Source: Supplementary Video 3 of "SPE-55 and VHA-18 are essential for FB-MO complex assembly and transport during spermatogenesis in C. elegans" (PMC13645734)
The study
The authors study two proteins, the casein-like kinase SPE-55 and the v-ATPase H subunit VHA-18, in C. elegans, and test what they do in sperm formation, sperm activation and fertility. C. elegans sperm have no flagellum; they are amoeboid and crawl with a single pseudopod.

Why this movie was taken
It is the control for a companion movie of sperm from spe-55 mutant males. Males with normal spe-55 (called WT or control in the paper) supplied sperm to feminized fog-2 worms, and the sperm were filmed inside the recipient's uterus. Sperm carry GFP::NKB-2 (green; beta subunit of the Na+/K+ ATPase, on the sperm plasma membrane and later in fused membranous organelles) and H2B::mCherry (red; histone, nucleus). The fluorescence is overlaid on a grey transmitted-light image. Single panel; no anatomical structure is labelled. The printed clock runs from 00:00 to 49:30, read here as min:s. Scale bar 50 µm.

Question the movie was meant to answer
Where are the male-derived sperm in the recipient's reproductive tract, and how do they behave over time?

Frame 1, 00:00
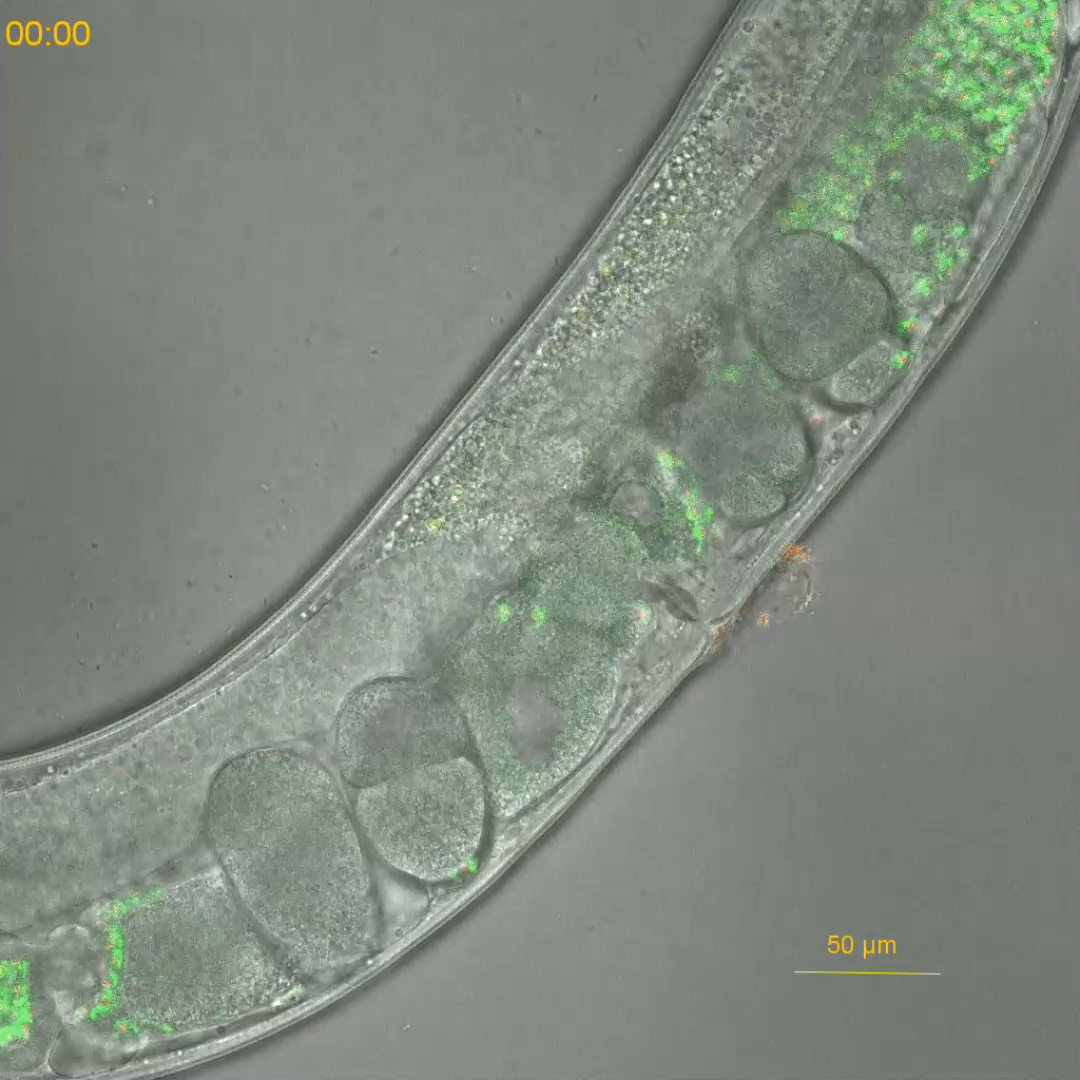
The system is the reproductive tract of a mated, feminized *C. elegans*. Two uterine arms meet at the vulva, and each ends in a spermatheca, where ovulated oocytes meet sperm. Because fog-2 females make no sperm of their own, fertilization depends on what males deliver. In normal matings, sperm enter through the vulva, activate, and extend a pseudopod driven by major sperm protein (MSP) assembly. They then crawl past the eggs, guided partly by oocyte-derived prostaglandins, to the spermathecae. Passing eggs sweep some sperm back out, so they must keep returning. This control asks where sperm with normal spe-55 settle and how they move.

Fertilization has already occurred: one embryo near the middle of the uterus is at the two-cell stage, and other eggs lie in line on both sides of the slit-like vulva. GFP::NKB-2 and small H2B::mCherry nuclei mark sperm packed densely at the far end of one arm and at the visible edge of the other, probably in or near the two spermathecae. Fewer sperm occupy crevices between eggs and the uterine wall, including a row along the angular, probably recently ovulated egg in the lower arm. This distribution suggests that most sperm have already migrated, but a single frame cannot show crawling.

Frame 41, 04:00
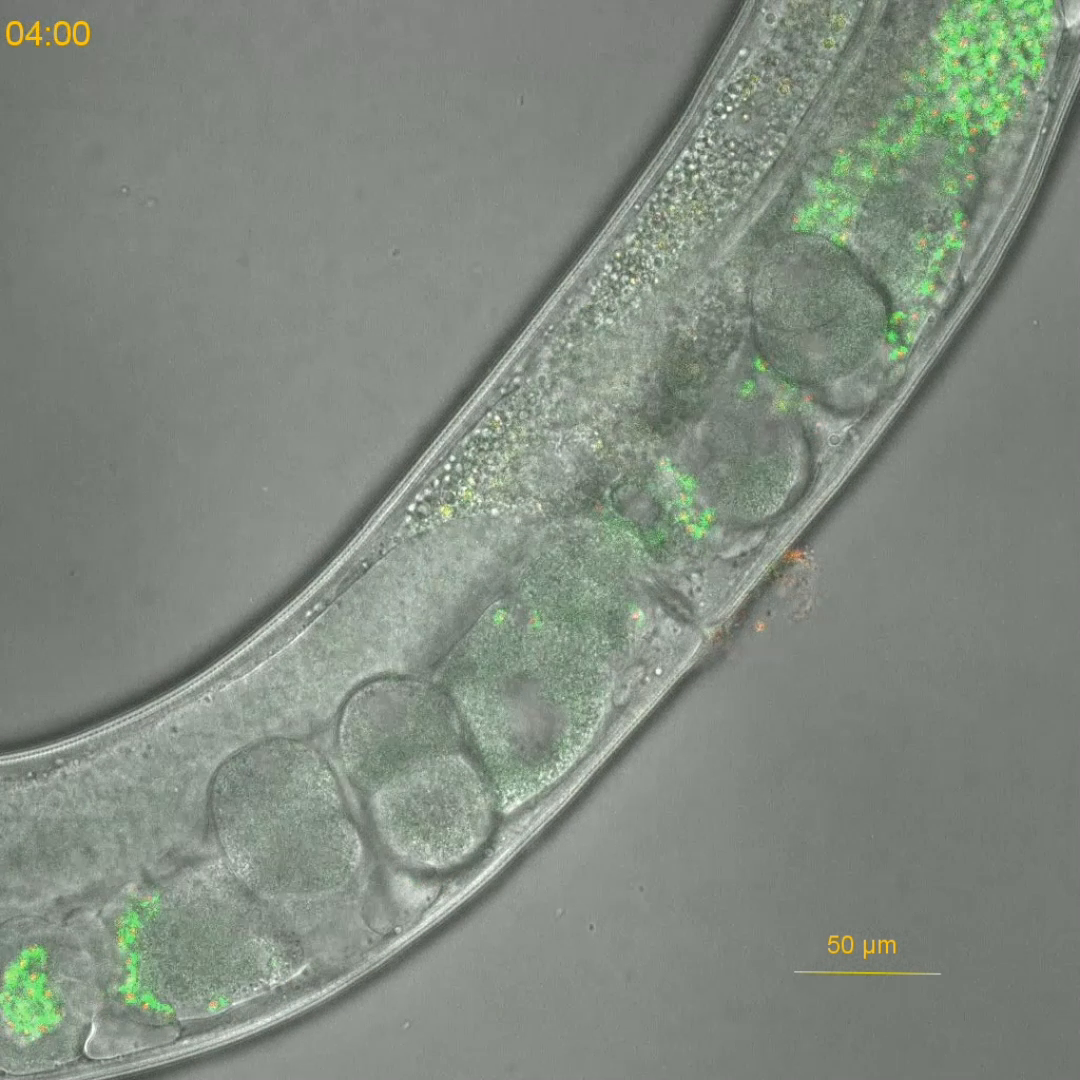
Two processes run side by side: a zygote furrows while sperm crawl past its neighbour. In the lower arm, the elongated egg next to the two-cell embryo was smooth at 00:00. A furrow crosses it by about 02:00, and by 04:00 its upper half has rounded up. This could be cytokinesis, in which an actomyosin ring pinches the zygote into AB and P1, or pseudocleavage, a transient furrow made by cortical flow before the first mitosis. The last focal shift dims the other half, so the frames cannot yet decide.

A small sperm cluster slides along the wall-facing edge of the older, nearly stationary two-cell embryo. It moves about 20 µm toward the lower-arm spermatheca by 03:30, about 6 µm/min, then nearly fades from view. Wild-type sperm are known to average 8.6 µm/min in the uterus, and 4.3 µm/min in net progress toward the spermatheca (PMC3561059). Movement past a still egg favours active MSP-driven crawling, though uterine fluid flow could contribute.

The dense populations at both ends persist, as expected of sperm retained near the site of fertilization. The row bordering the angular egg looks thicker as that egg becomes rounder. The sperm newly visible between upper-arm eggs may have crawled there or come into focus.

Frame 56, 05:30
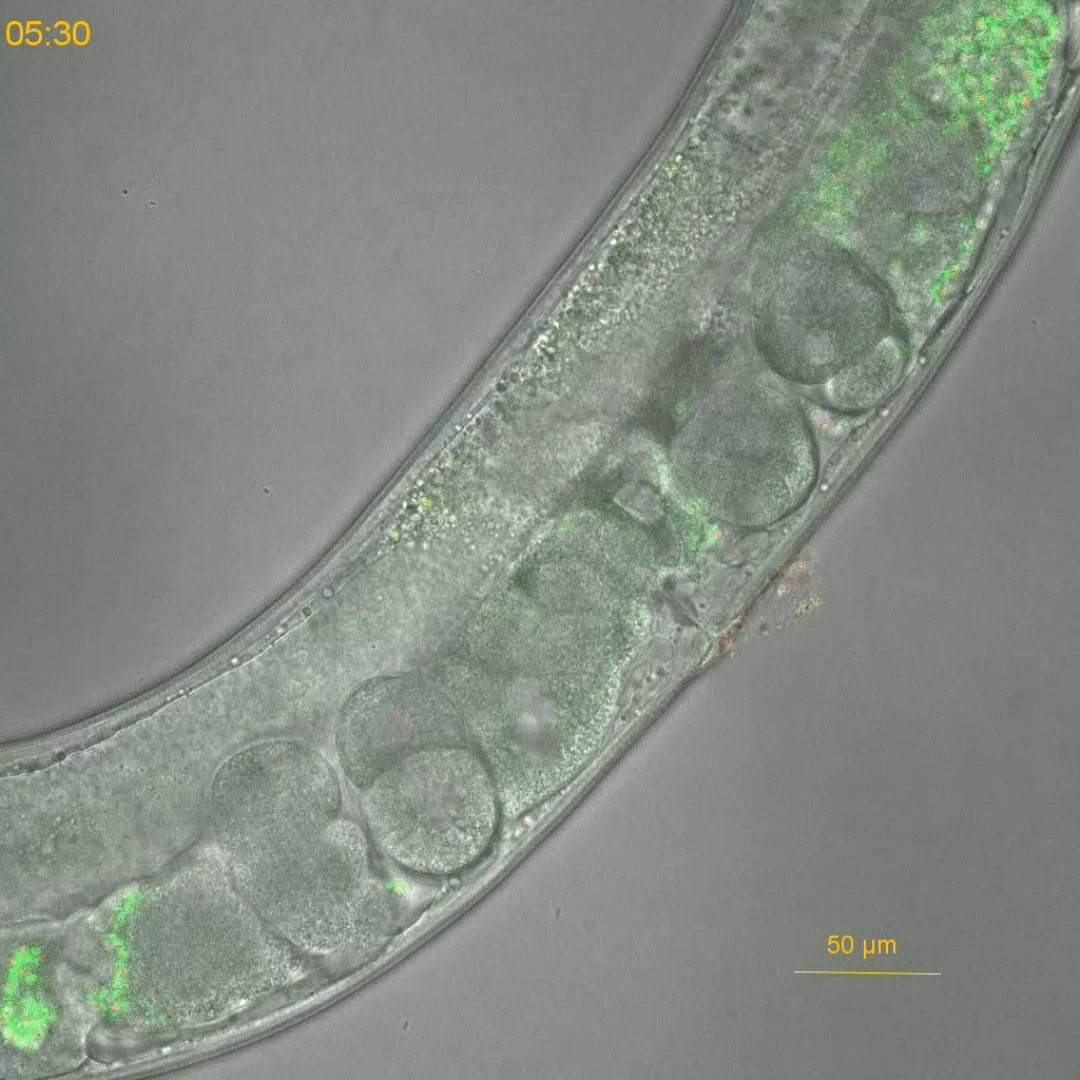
The embryos stay in place while a small group of sperm sits in the passage between them. A small GFP::NKB-2 cluster with H2B::mCherry signal comes into view by about 05:00. It lies at the wall-side gap just beyond the two-cell embryo, on the side toward the lower spermatheca. It could be the cluster tracked earlier, having continued along the same route, but it was lost from view for a while, so its identity and speed are uncertain.

The neighbouring lower-arm embryo now shows both lobes with a notch between them, though no complete boundary is visible. Its furrowing is therefore not proven cytokinesis: incomplete division or a transient pseudocleavage furrow would also fit.

The dense sperm at both ends and the row bordering the lowest egg persist, consistent with retention near the fertilization site. Sperm between the upper-arm eggs fade, and a small blastomere sharpens beside a larger one, as focus shifts, so neither indicates migration or a new division.

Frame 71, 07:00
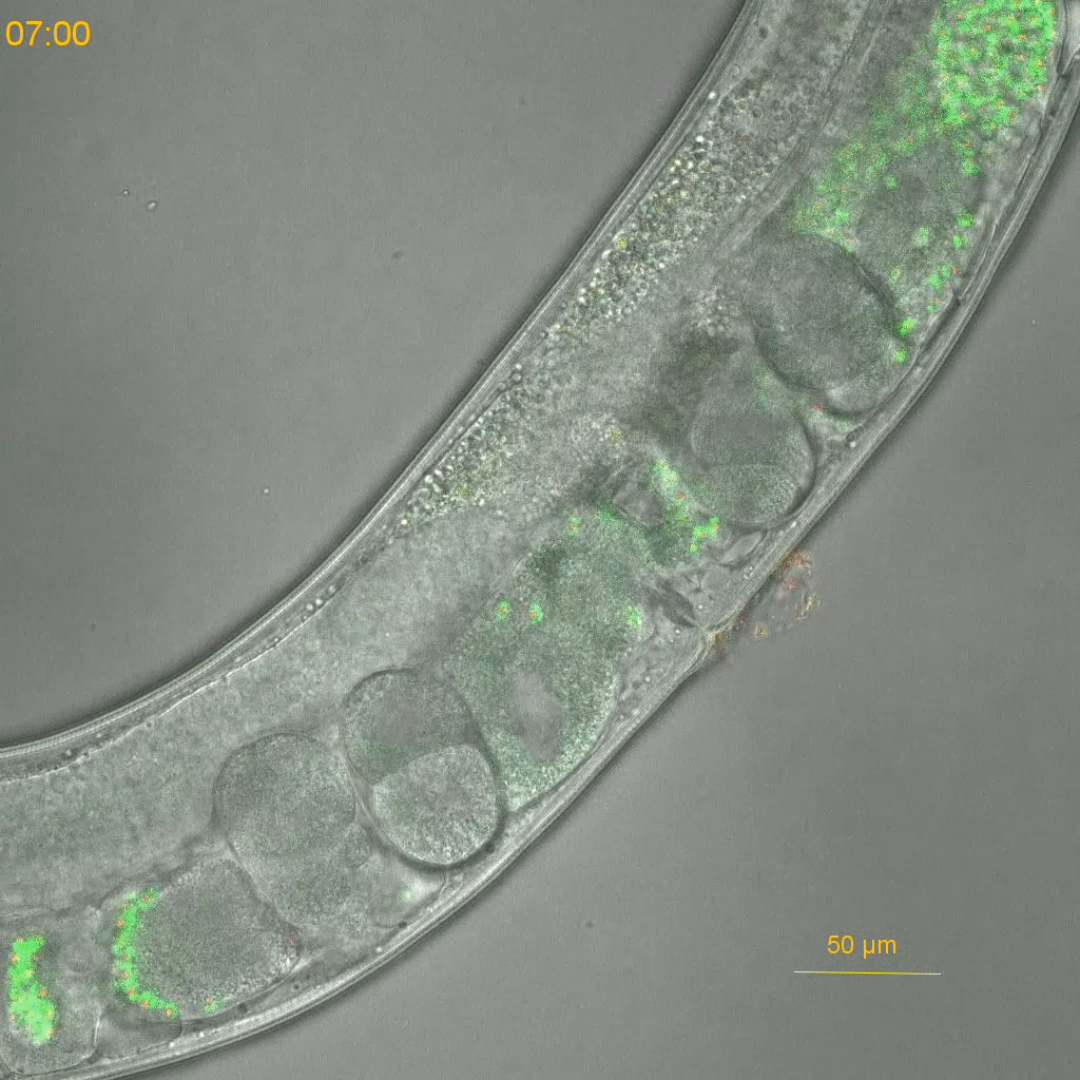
The younger lower-arm embryo appears to relax its furrow rather than finish dividing. The notch facing the two-cell embryo becomes shallower from 05:30 to 07:00, and no boundary forms across the cytoplasm. This favours pseudocleavage, in which known actomyosin cortical flow during zygote polarization makes a furrow that then regresses. Because focus also shifts, incomplete sectioning of a real cytokinetic furrow remains possible.

The small sperm group beside it barely moves for about a minute, then dims, so these sperm have paused or been held in the gap, with no further sign of progress toward the spermatheca. Sperm form a sharper crescent around the spermathecal end of the lowest egg, and more clusters appear near the vulva. Both changes could be focus; the clusters stay put once visible.

A faint H2B::mCherry spot without GFP::NKB-2 appears at that egg's vulva-facing end at 07:00. It could be paternal chromatin inside the egg or an adjacent sperm; one frame cannot decide.

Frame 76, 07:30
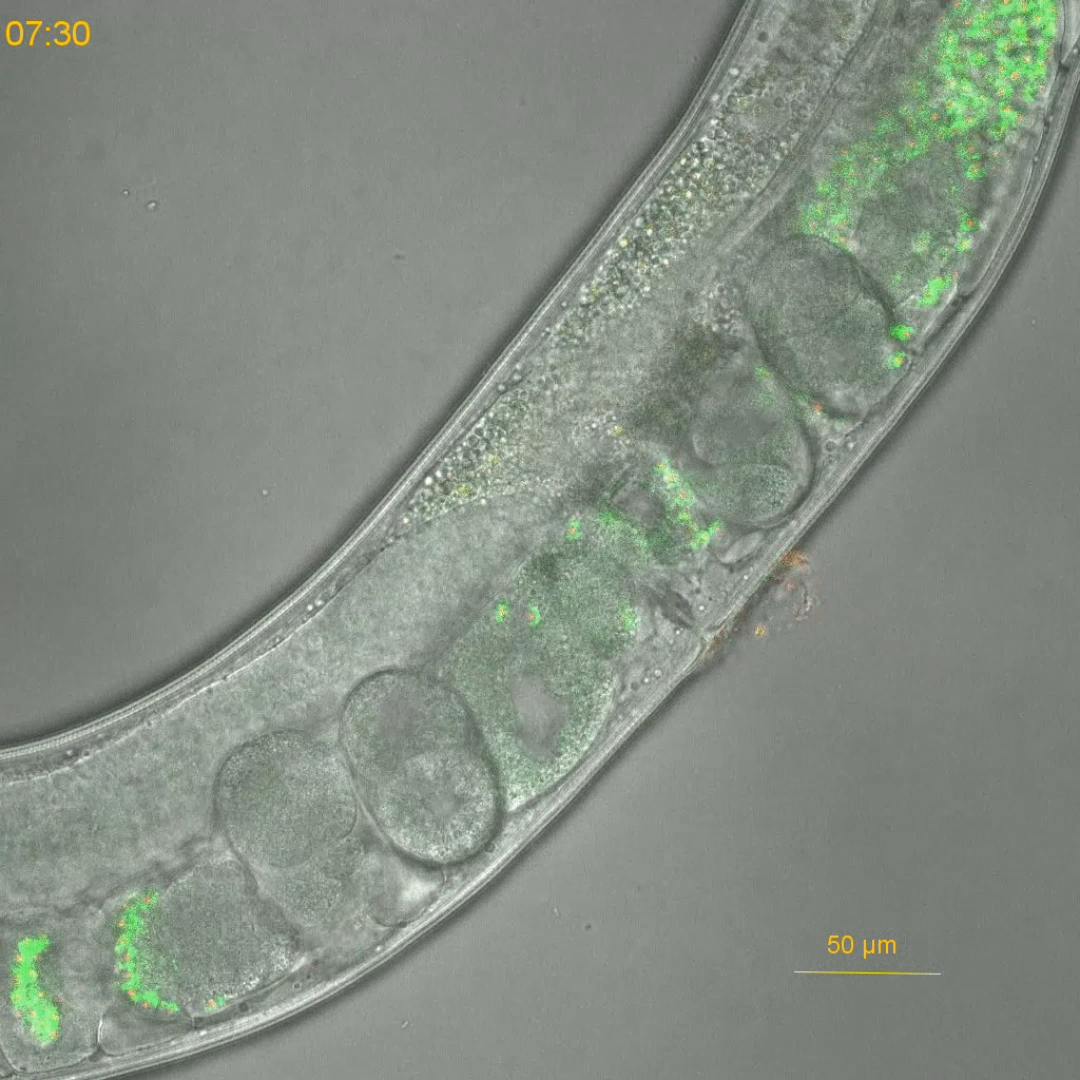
The sperm mostly hold their positions over these 30 s, as expected for a population already lodged near the fertilization site and in crevices between eggs. The groups beside the vulva and the crescent on the lowest egg stay in place. So do two sperm wedged between the uppermost clear egg and the uterine wall, while an H2B::mCherry nucleus persists in the next gap between eggs.

Just spermathecal to those two, scattered sperm now look like a compact, GFP::NKB-2-bright cluster. They may have crawled together, but sperm throughout that arm sharpen while the two-cell embryo's boundary blurs, so a focal change explains much of this.

The isolated H2B::mCherry spot at the lowest egg's vulva-facing end is gone, so it is no longer good evidence for paternal chromatin. The younger embryo still has no complete division boundary, which remains consistent with pseudocleavage. In the two-cell embryo, granules radiate around a small clear centre in the lower blastomere, probably a microtubule aster.

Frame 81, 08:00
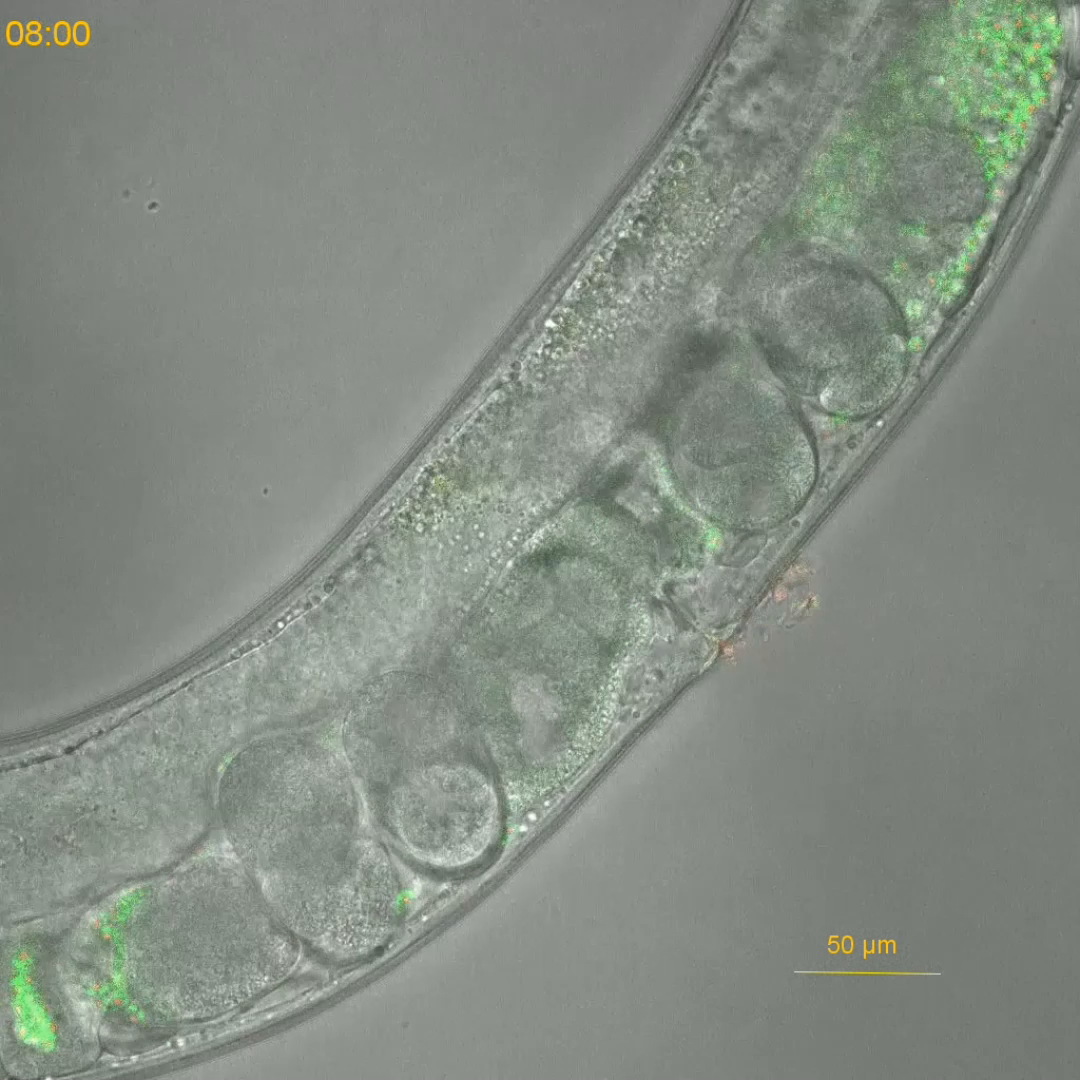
The sperm appear to be holding their stations in both arms, because most of the changes in these 30 s come from a deeper or shallower plane through the uterus. The group in the wall-side gap beside the younger lower-arm embryo is visible again, close to where it dimmed. If these are the same sperm, they were probably lodged there out of focus rather than departing. Sperm near the vulva fade together while the embryos' outlines change, which argues against their having crawled away in concert.

In the upper arm, sperm surround a rounded egg profile and line the adjacent wall, so this population occupies the space around an egg rather than a solid plug.

The two-cell embryo's lower blastomere now has a sharp, round outline; mitotic rounding is possible, but a different section explains it equally well. The uppermost clear egg shows opposing notches, probably a blastomere boundary newly in focus. The younger embryo remains waisted without a complete partition, leaving pseudocleavage versus cytokinesis unresolved.

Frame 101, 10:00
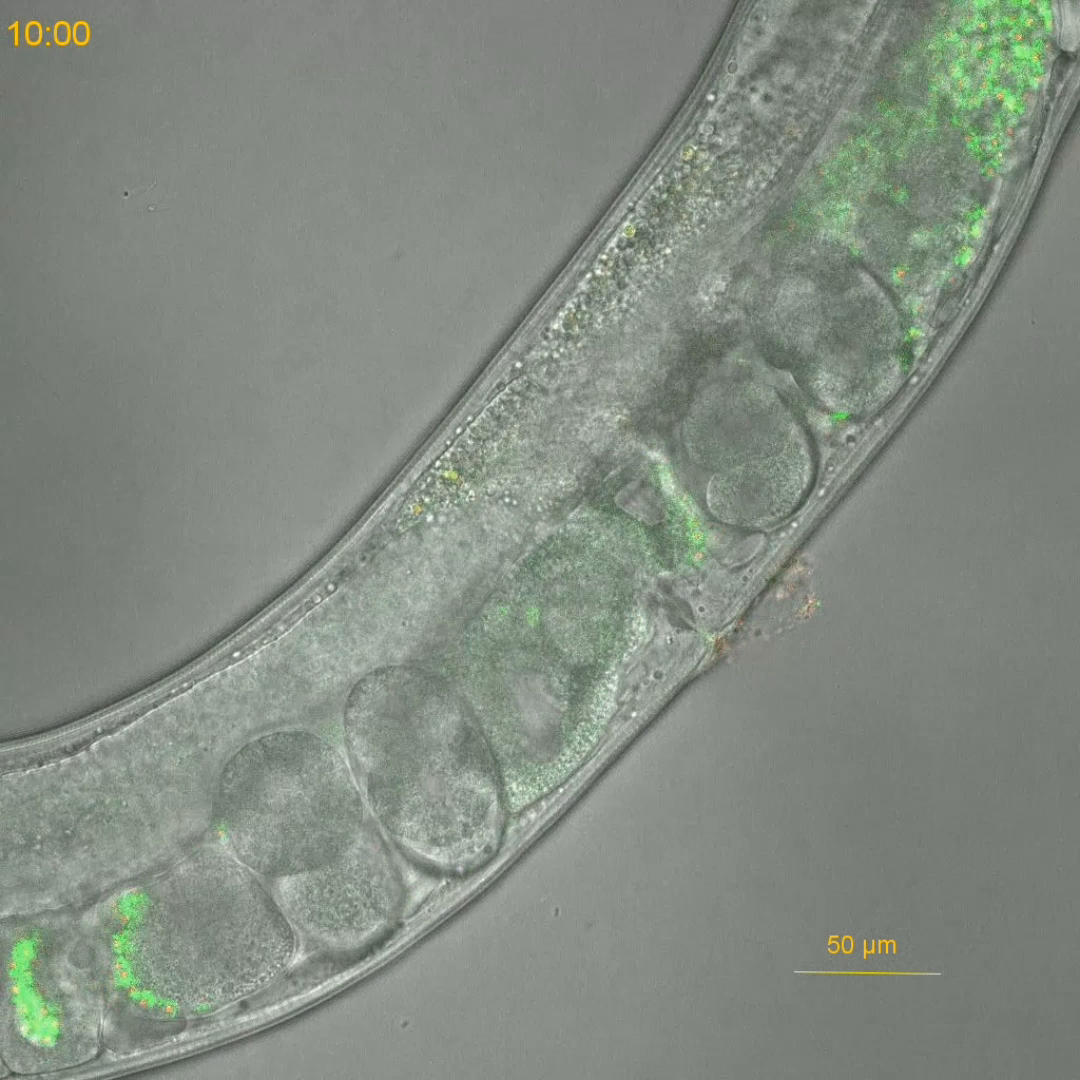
A few sperm crawl along the younger lower-arm embryo toward the spermatheca, the clearest directed movement so far. A tiny GFP::NKB-2 spot with H2B::mCherry slides around the embryo's inner edge in every frame from 08:00 to 10:00. It covers about 23 µm, roughly 12 µm/min, while the embryo stays in place. It heads for the crevice in front of the lowest egg. Steady travel past a still embryo, with other sperm nearby not moving, favours MSP-driven crawling over bulk flow.

From about 08:30 a boundary crosses the younger embryo's waist, and by 09:30 it separates a larger part from a smaller one, as AB and P1 would be. By 10:00 the notch beside the two-cell embryo has smoothed although the inner boundary remains. The embryo may have divided, or a deep pseudocleavage furrow may be starting to relax. The older embryo's round lower blastomere loses its outline by about 09:30. Progress beyond two cells is possible, but focus is shifting too.

Elsewhere, sperm line the lowest egg's spermathecal end in a tighter crescent, and the wall-side group fades without visible travel. The brighter vulval band may reflect gathering sperm or focus. The upper-arm population persists, with clusters rearranging along the wall.

